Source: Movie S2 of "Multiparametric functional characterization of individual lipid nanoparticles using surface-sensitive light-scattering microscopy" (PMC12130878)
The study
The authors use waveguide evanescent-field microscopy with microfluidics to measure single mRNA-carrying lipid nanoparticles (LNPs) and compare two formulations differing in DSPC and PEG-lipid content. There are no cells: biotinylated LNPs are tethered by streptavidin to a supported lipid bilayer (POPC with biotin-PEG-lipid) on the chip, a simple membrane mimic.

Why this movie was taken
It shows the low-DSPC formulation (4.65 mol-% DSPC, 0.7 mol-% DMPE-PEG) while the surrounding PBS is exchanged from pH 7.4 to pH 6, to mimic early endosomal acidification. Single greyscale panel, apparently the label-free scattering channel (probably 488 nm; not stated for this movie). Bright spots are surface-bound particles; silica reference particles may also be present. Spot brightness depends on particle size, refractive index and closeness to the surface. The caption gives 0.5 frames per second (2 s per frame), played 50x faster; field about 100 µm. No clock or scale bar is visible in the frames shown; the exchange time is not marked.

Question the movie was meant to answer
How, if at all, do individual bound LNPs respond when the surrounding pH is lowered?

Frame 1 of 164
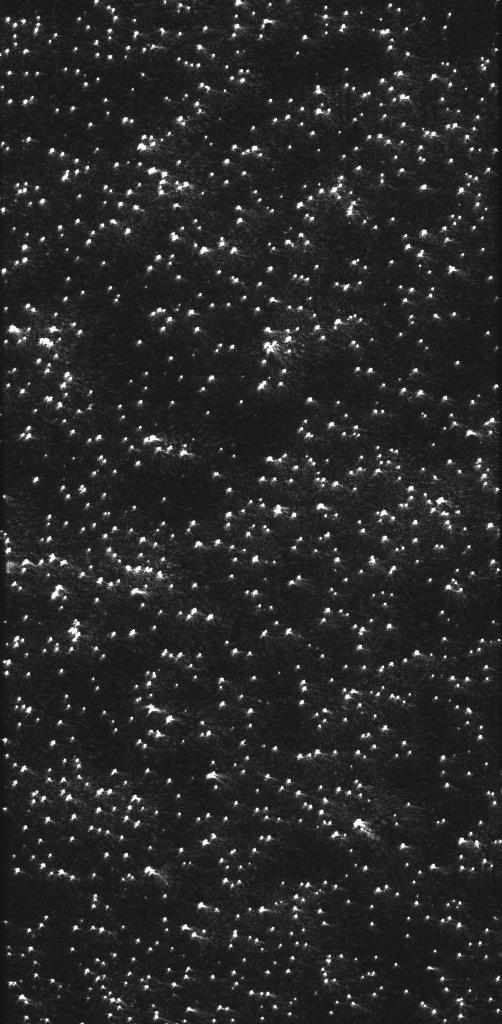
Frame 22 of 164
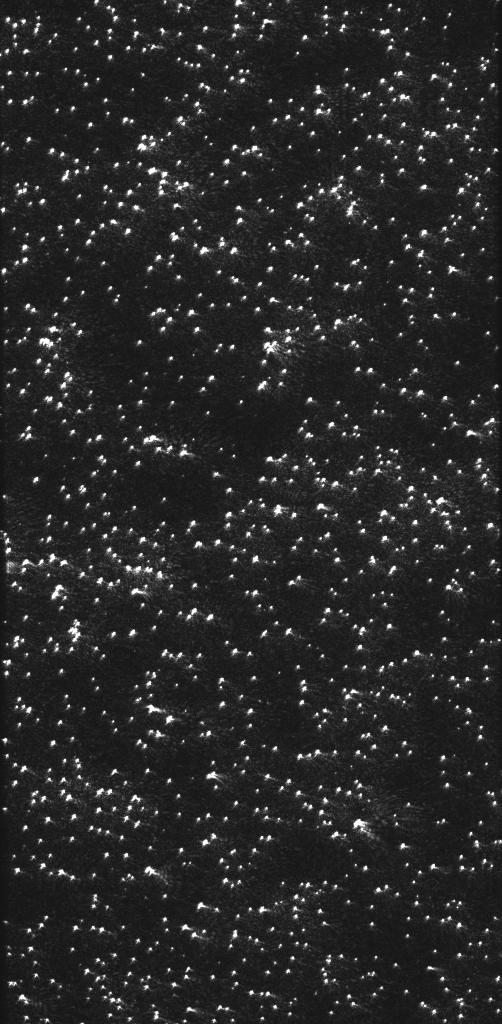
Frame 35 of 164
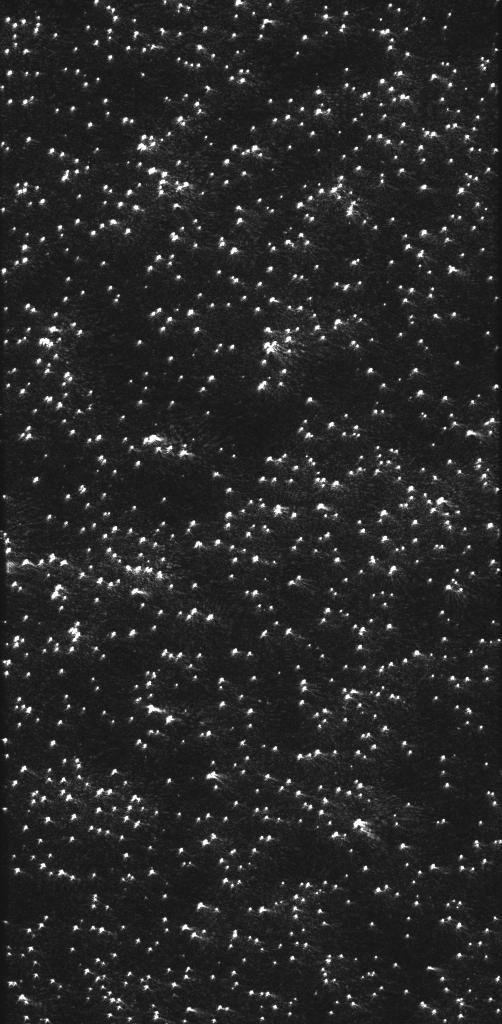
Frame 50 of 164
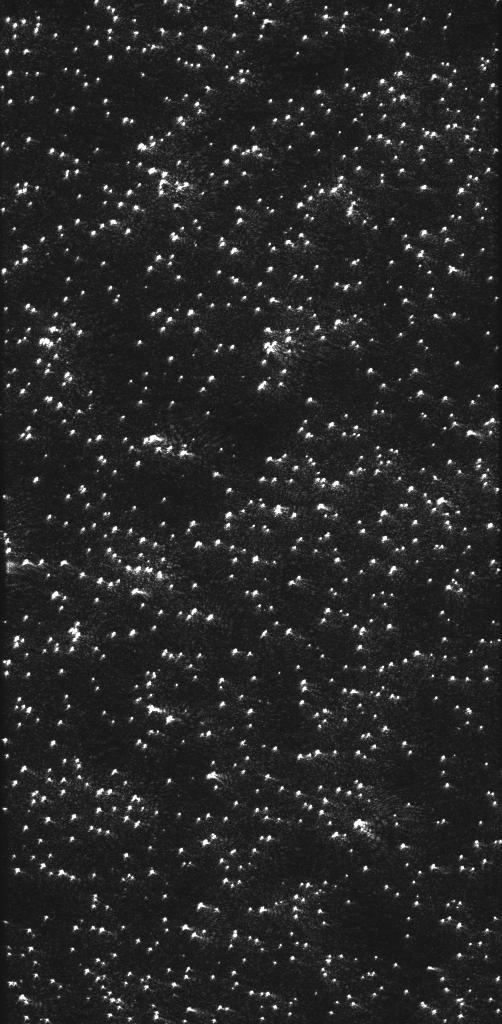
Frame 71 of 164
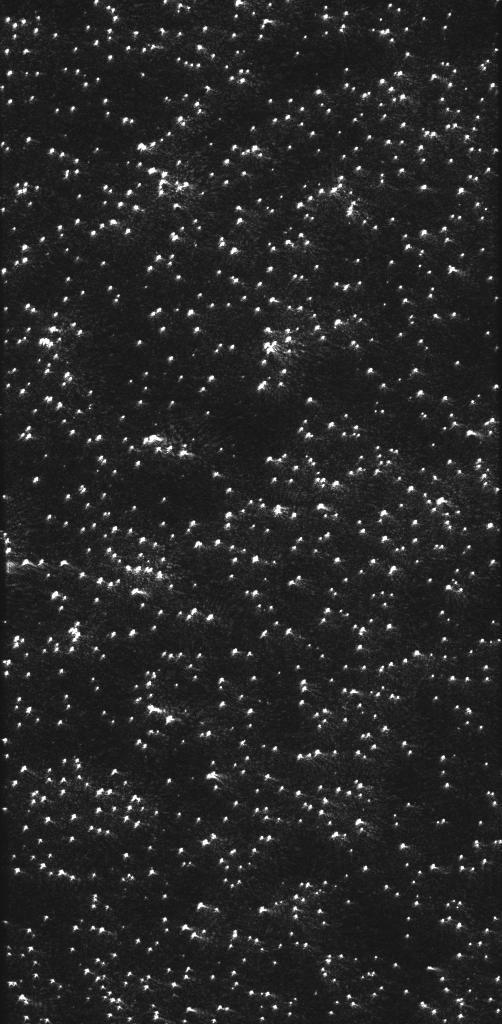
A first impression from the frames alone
Apparent acid-triggered collapse although no anionic lipid was added to the bilayer. Seen: a synchronised wave of abrupt losses, most of them to background. Established: LNP fusion in acid is usually attributed to protonated ionizable lipid meeting anionic lipid, and POPC carries no net charge. Inference: if these losses are collapse, the charge may come from the chip surface showing through bilayer defects, from charged groups on the biotin-PEG-lipid, or from streptavidin; or protonation alone may destabilise the weakest particles. Detachment is the main alternative, because charging could weaken contacts or flow could strip weak tethers.

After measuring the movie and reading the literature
Acid makes some membrane-bound lipid nanoparticles suddenly fail
When the liquid turns mildly acidic, 187 of 1,242 mRNA lipid nanoparticles tethered to an artificial membrane suddenly lose most or all of their signal; the paper already reports this as fusion, and its membrane was made with 5% of a negatively charged PEG-lipid rather than being charge-free as the first reader assumed.

What this movie cannot show should come first. It has one scattering channel, so it cannot tell a nanoparticle that melts into the membrane from one that leaves, and no neutral-bilayer or constant-pH control for this formulation was supplied.

What is seen is clear. Of 1,242 spots none is lost before frame 20, although planted early steps were recovered in 300 of 300 trials. Then 187, or 15%, drop by at least 40%. After merging double detections, 157 of 183 fall in frames 20-71, and 119 end below a tenth of their starting brightness. Among dimmer, never-saturated spots only 13 of 28 do, so 'most to background' depends partly on brightness. It is a burst of individual waits, without a front crossing the field.

The comparison movies fit acid-triggered failure of this formulation. High-DSPC particles lose 19 of 1,133; losses per 1,000 particles per 100 frames are 108 here, 4.3 there and 1.1 during injection without a pH drop.

Evidence on mechanism is mixed. Forty-eight of 183 events are partial; of 11 isolated ones, 8 keep their peak position, while 3 shift and may be unresolved pairs. Complete losses leave almost nothing. A faint transient halo first appeared (p = 0.006) but mostly came from losses caught mid-exposure (p = 0.12 in the other 92). The case for fusion therefore rests on the paper: preserved fluorescence in one subpopulation, rhodamine loss in 72% of droppers, and no steps on PLL-g-PEG. Rhodamine loss alone would also fit detachment, and PLL-g-PEG does not exclude a particle pulling out its lipid anchor. I put fusion or collapse at about 80% for most events.

The first reader's puzzle, acid collapse without anionic lipid, is mistaken. The bilayer was made with 5 mol% DSPE-PEG2000-biotin, which keeps its phosphate charge (established chemistry), nominally close to the 6% POPS of earlier membranes. The authors call it weakly anionic and invoke electrostatic attraction. The PEG-lipid and streptavidin, both on the reader's list, are the likely sources, by inference. Bilayer defects gain no support, though small ones would escape my test.

The source paper plots these steps, waits and fractions in Fig. 5 and cites this movie; SI Figs S11 and S16 show no dependence on size, index or cargo. The nearest other paper, PMC11363135, saw over 90% scattering loss and under 15% fusion on planar POPS bilayers. The observation is real, ordinary and already reported. Open: how many complete losses are detachment, and whether a truly neutral bilayer would fuse.

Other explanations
1. Detachment: as main cause about 12%; for a share of the 119 complete losses not excluded. For: median residue 0.5 grey levels against an initial 76.5; no spill halo in single-frame losses. Against: partial drops, preserved fluorescence in one subpopulation, scarcity in S3, no PLL-g-PEG steps (which does not exclude a lipid anchor pulling out of the bilayer), no credible re-landing (2 weak candidates).
2. Flow stripping without acid, under 3%: 0 losses before frame 20, where S2's mean rate predicts 25. But an S1-like rate predicts only 0.25, so this excludes the burst rate, not a low background. S1's formulation is not stated.
3. Protonation alone breaking weak particles, about 5%: no PLL-g-PEG steps.
4. Bilayer defects/bare chip as dominant, 5-10%: no clustering or gradient; defects smaller than particle spacing are untested.
5. Partial drops as one of an unresolved pair vanishing: of 11 isolated cases, 2 moved their peak by 3 px or more and 1 by 1 px; 8 did not. Median centroid shift 0.4 px against 0.03 in survivors, partly clipping. So collapse in place is not proven for all partials.
6. Drift, repeated frames or display artefact: excluded.

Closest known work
PMC12130878 (source, opened): same events, same electrostatic account. Nothing in the observation is left as new.
PMC11363135 (opened; its supplement not available): nearest other paper. Same low-DSPC composition, acid-triggered fusion with Rhod-DOPE dispersing; on planar glass, scattering falls over 90% and under 15% fuse. Differs: 6% POPS, mostly nanoporous silica.
PMC9798854 (opened): acid binding and disintegration on 6% POPS; streptavidin-tethered LNPs transfer lipid.
PMC12673520 (opened by keyword): related LNPs, serum effects.
PMC9264317 and PMC6780652 (abstract openings only).
Left over: only the choice of anionic group, which is not isolated by any control.

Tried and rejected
Regional wave (rho 0.04 and 0.03). Neighbour-triggered failure: p = 0.01-0.06, not significant after deduplication and distance bins (lowest p = 0.06 of 14). Pre-drop brightening as predictor: 6.5% of later responders against 7.3% of survivors. Brightness as predictor: 12-17% fail in every quintile. Spill halo: 109 complete losses showed a weak transient at 4-8 px (0.32 against 0.05 grey levels, p = 0.006); in the 92 whose loss was finished in the first frame it is 0.22, p = 0.12, so mostly 17 mid-exposure losses. A planted halo of 0.5-1 grey level was detected there; thinner lipid is invisible. Residue: full-loss sites exceed empty sites slightly (0.52 against -0.01, p = 2e-7), with 18% of isolated sites above the empty 95th percentile: a faint remnant in a minority, or neighbour light. Re-landing: 2 weak candidates. Searches for MC3-LNP fusion with a purely zwitterionic bilayer found no close match.

